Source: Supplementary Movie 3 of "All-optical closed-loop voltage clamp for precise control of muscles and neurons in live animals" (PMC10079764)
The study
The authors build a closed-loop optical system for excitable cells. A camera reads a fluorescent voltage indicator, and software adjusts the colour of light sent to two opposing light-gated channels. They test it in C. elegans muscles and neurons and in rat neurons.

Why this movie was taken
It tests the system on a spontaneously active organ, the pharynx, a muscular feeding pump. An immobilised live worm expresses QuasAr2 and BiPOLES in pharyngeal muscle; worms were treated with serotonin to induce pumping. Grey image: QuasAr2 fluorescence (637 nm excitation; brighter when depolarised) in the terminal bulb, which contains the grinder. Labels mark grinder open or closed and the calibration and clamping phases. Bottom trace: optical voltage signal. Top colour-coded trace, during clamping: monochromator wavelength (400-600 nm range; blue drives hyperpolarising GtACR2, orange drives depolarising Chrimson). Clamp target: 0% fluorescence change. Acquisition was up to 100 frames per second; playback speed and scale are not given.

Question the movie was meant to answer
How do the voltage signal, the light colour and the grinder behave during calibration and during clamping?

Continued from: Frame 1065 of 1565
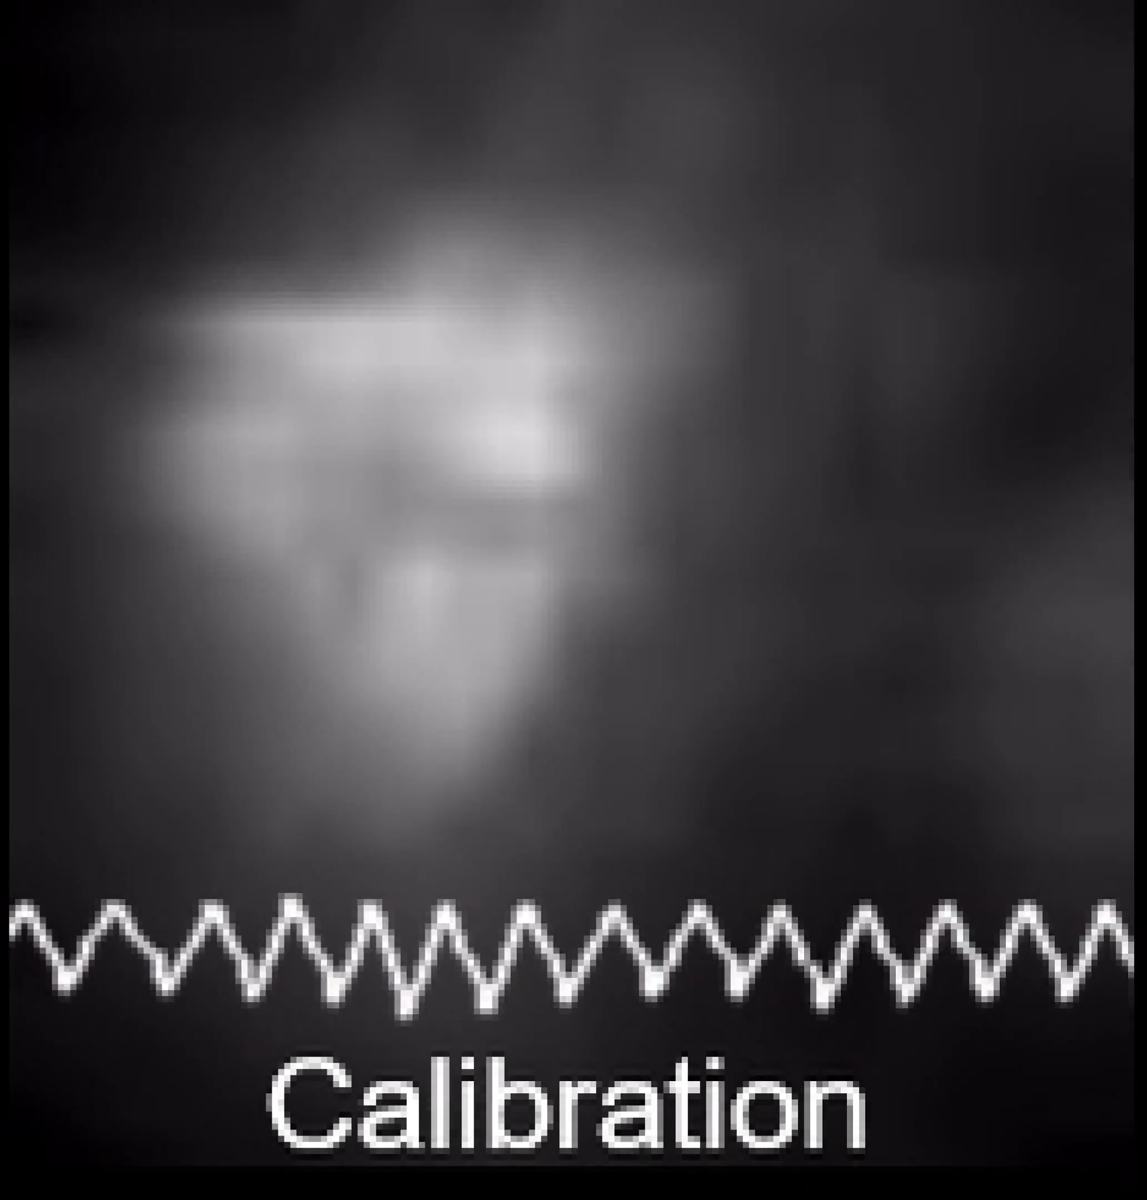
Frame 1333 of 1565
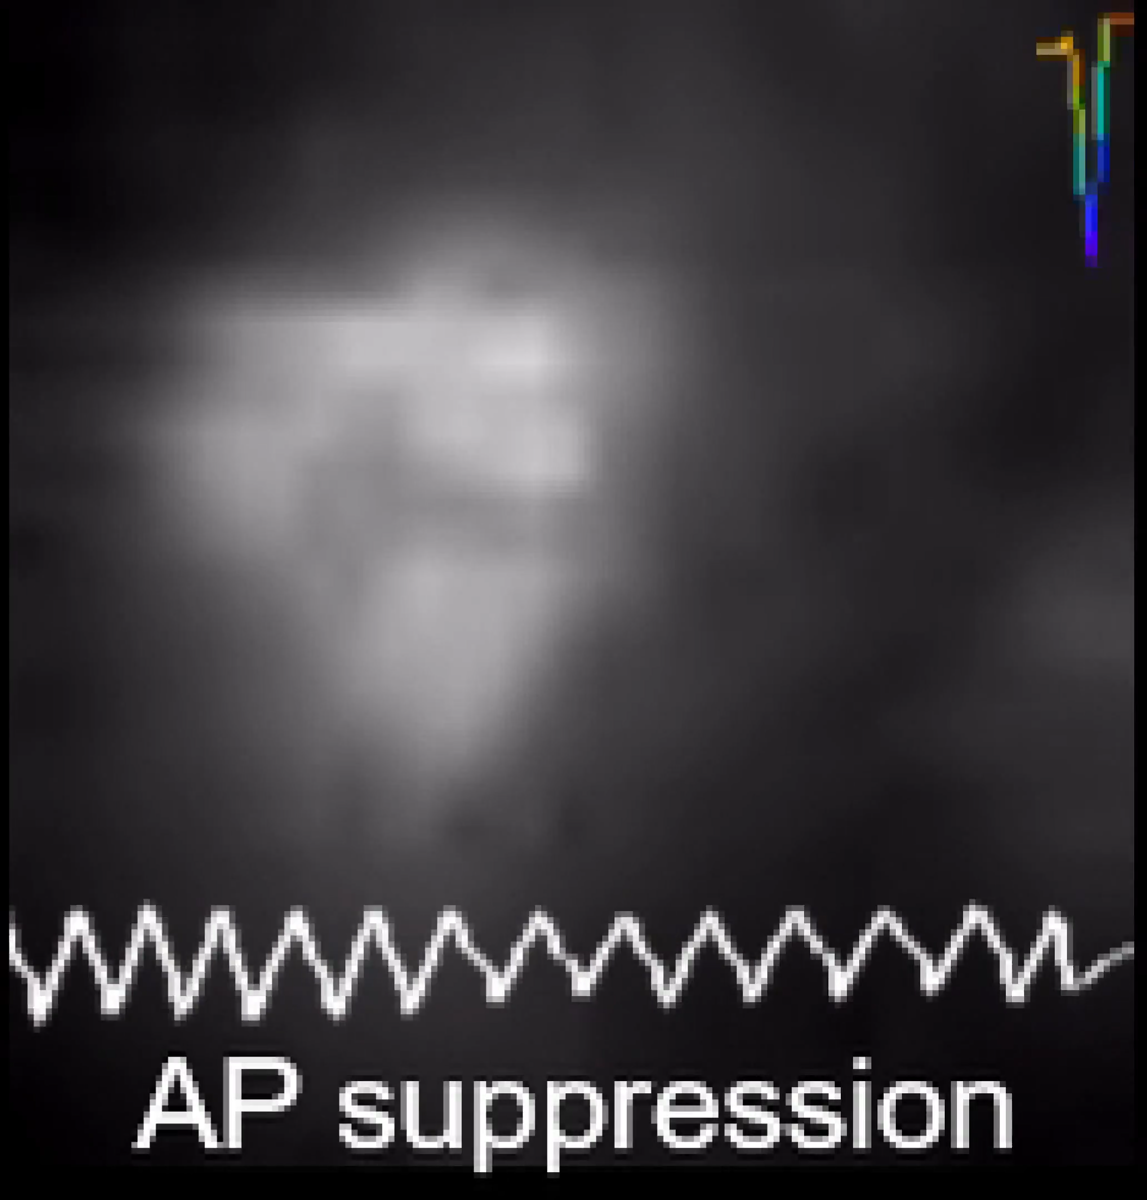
Feedback has taken hold of the terminal bulb muscle and pumping has stopped. After the last full beat the lobes no longer rearrange from about frame 1294, just as the AP suppression label fades in, and they stay close to the pattern labelled grinder closed. The bulb's brightness swing falls by more than half. Contraction and grinder opening thus appear arrested at once.

The traces reach this moment some 35 frames later because the plot trails the image. After one last, smaller peak the voltage falls steeply, then creeps upward much more slowly than any calibration upstroke. The light starts orange, sweeps through to violet-blue around this fall, then returns to orange-red while the voltage is still climbing. Blue light should open GtACR2, shunting and hyperpolarising the membrane; the later orange drive through Chrimson probably lifts it back toward target. The fall begins slightly before the light leaves orange, and the bluest point comes just after the voltage minimum, so natural repolarisation probably contributes and GtACR2 may chiefly delay the next action potential.

Just before clamping, calibration included a run of faster beats with deeper troughs, then the slowest and smallest beats so far. The earlier recovery argues against simple progressive fatigue and favours fluctuating drive.

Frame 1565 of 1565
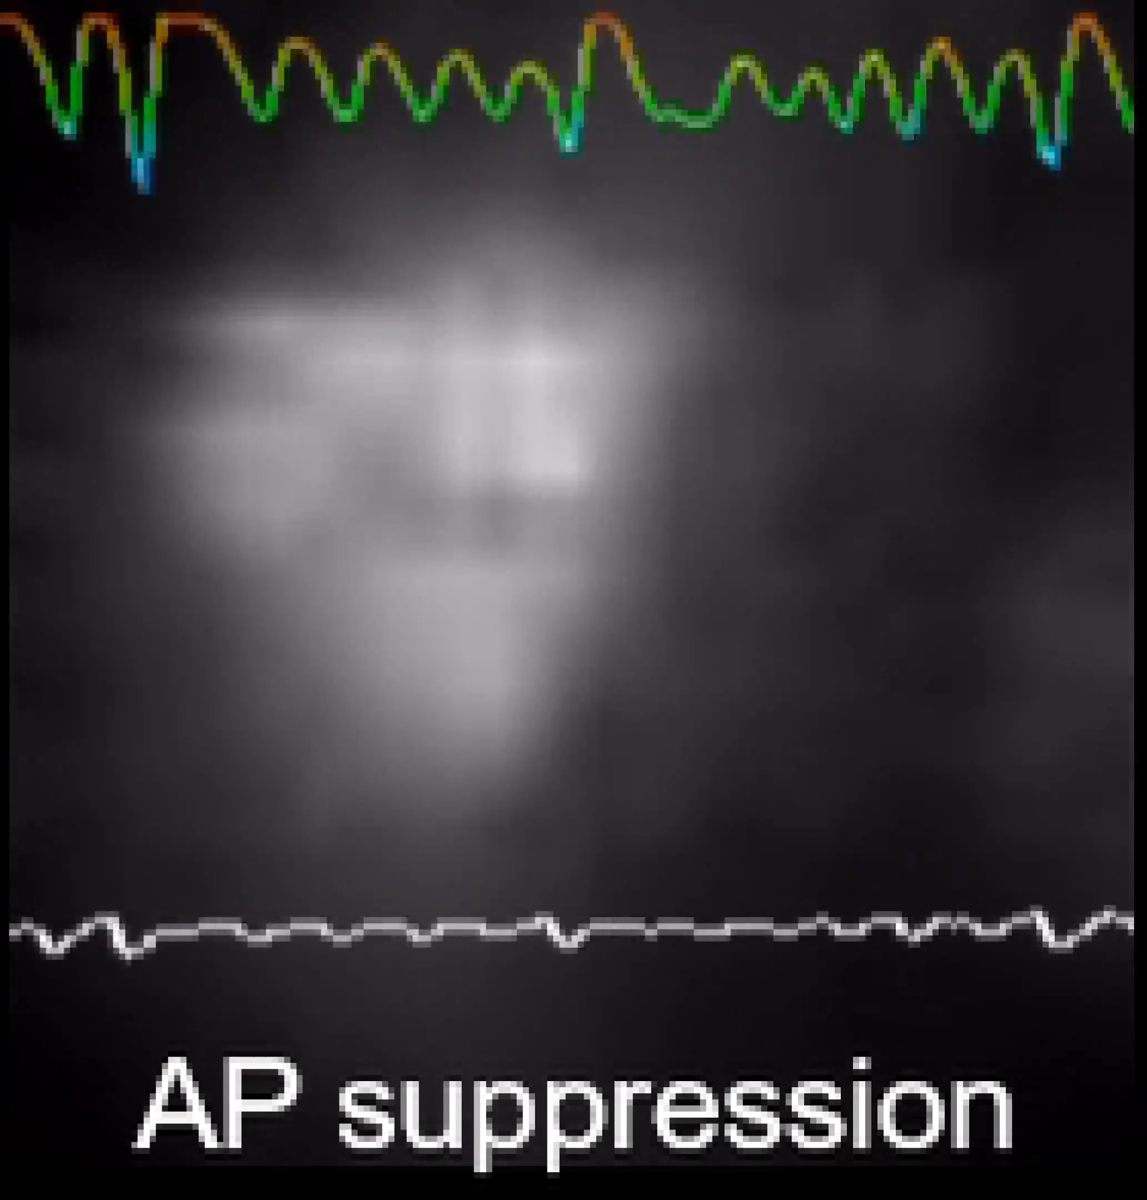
Feedback now holds the terminal bulb muscle near one voltage, and the clamp has tightened as it ran. At first the voltage climbed slowly and dropped back about every 23 frames, and the light sat at its orange-red limit between short sweeps toward cyan. The drops then mostly became smaller, and the light became graded, cycling between orange and green and turning blue-cyan only around larger deflections. It shortens after a small rise, then goes orange after the dip. No full-sized action potential appears in the displayed trace: most ripples are about a tenth to a fifth of the swings just before clamping, the largest about two fifths.

The muscle lobes barely move and keep the arrangement labelled grinder closed, never approaching the open pattern. Pumping has therefore stopped with the grinder apparently shut, which suggests a bulb that is not contracting.

Intermediate wavelengths probably open GtACR2 and Chrimson together, setting a graded voltage between their two extremes, as shown for BiPOLES in neurons (PMC8313717). Later ripples recur at roughly the old pump spacing, suggesting persistent pacemaker drive, although hunting by the feedback loop could look similar.

The held signal lies in the upper part of the calibration range. It may mean partial depolarisation with inactivated calcium channels, but the closed grinder argues against sustained contraction, and the closed arrangement may itself be brighter.

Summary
The terminal bulb muscle fires rhythmic action potentials that drive contraction and move the grinder; serotonin probably sustains this rhythm here. QuasAr2 reports the voltage, and BiPOLES lets the software oppose deviations with light. Timing can only be given in frames.

The movie opens with a slowed, labelled example: the bulb is bright with the grinder closed, dims as it opens (held open to about frame 118), closes again while dim, then brightens (held closed to about frame 241). Calibration, from about frame 247 to 1291, shows repeated near-complete voltage swings while the lobes alternate between closed-like and open-like patterns. The open pattern follows the bright peak by about a quarter of a cycle. Swing height falls by about a quarter by frame 1065 and pacing becomes less even, with one stalled upstroke, but deeper, faster beats reappear before clamping, so simple fatigue is unlikely. Feedback begins at about frame 1294, and the bulb stops remodelling at once. The plotted traces trail the image by about 30 to 35 frames. By frame 1565 the muscle is held near one level, with small ripples and little lobe movement. GtACR2 and Chrimson probably act together there.

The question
The movie answers this clearly for voltage and light, and well for the grinder by comparison with the labelled stills. During calibration, voltage swings regularly, the grinder opens and closes with each beat, and no wavelength trace is shown. During clamping, light shortens after voltage rises and lengthens after dips, and full-sized action potentials disappear. The first few dips are large and about 23 frames apart, with the light sweeping from its orange-red limit to violet-blue or cyan; later control is finer, mostly orange to green. Most late ripples are about a tenth to a fifth of the swings just before clamping, the largest about two fifths. The lobes stay in the arrangement labelled grinder closed and never approach the open one, so pumping halts with the grinder apparently shut; no grinder label is shown during the clamp itself. No unclamped recovery is shown.

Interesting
Residual rhythm: under clamp, the light command still cycles at roughly the old pump spacing (frame 1565). Pacemaker drive may persist beneath the clamp; feedback hunting is an alternative. Confidence is moderate. Changing the feedback gain, or clamping a non-pumping worm, would separate them.

Bright but closed: the clamped signal sits in the upper part of the recent calibration range, yet the grinder looks closed, and in the slowed example the closed bulb is also the brighter one. Part of the signal may follow bulb geometry rather than voltage, or the muscle may be partly depolarised without contracting, with inactivated calcium channels. Confidence is low. Electrode recording, a voltage-insensitive fluorophore in the same muscle, calcium imaging, or moving the target lower would test this.

Clustered deep troughs: some faster beats reach deeper troughs (traces at frames 809, 1065 and 1296). Inhibitory M3 motor neurons, known to shorten pharyngeal action potentials (PMC4791602), might contribute; motion or sampling could mimic this. Confidence is low. M3 ablation or loss of its glutamate receptor AVR-15 should remove the clusters if M3 is responsible.

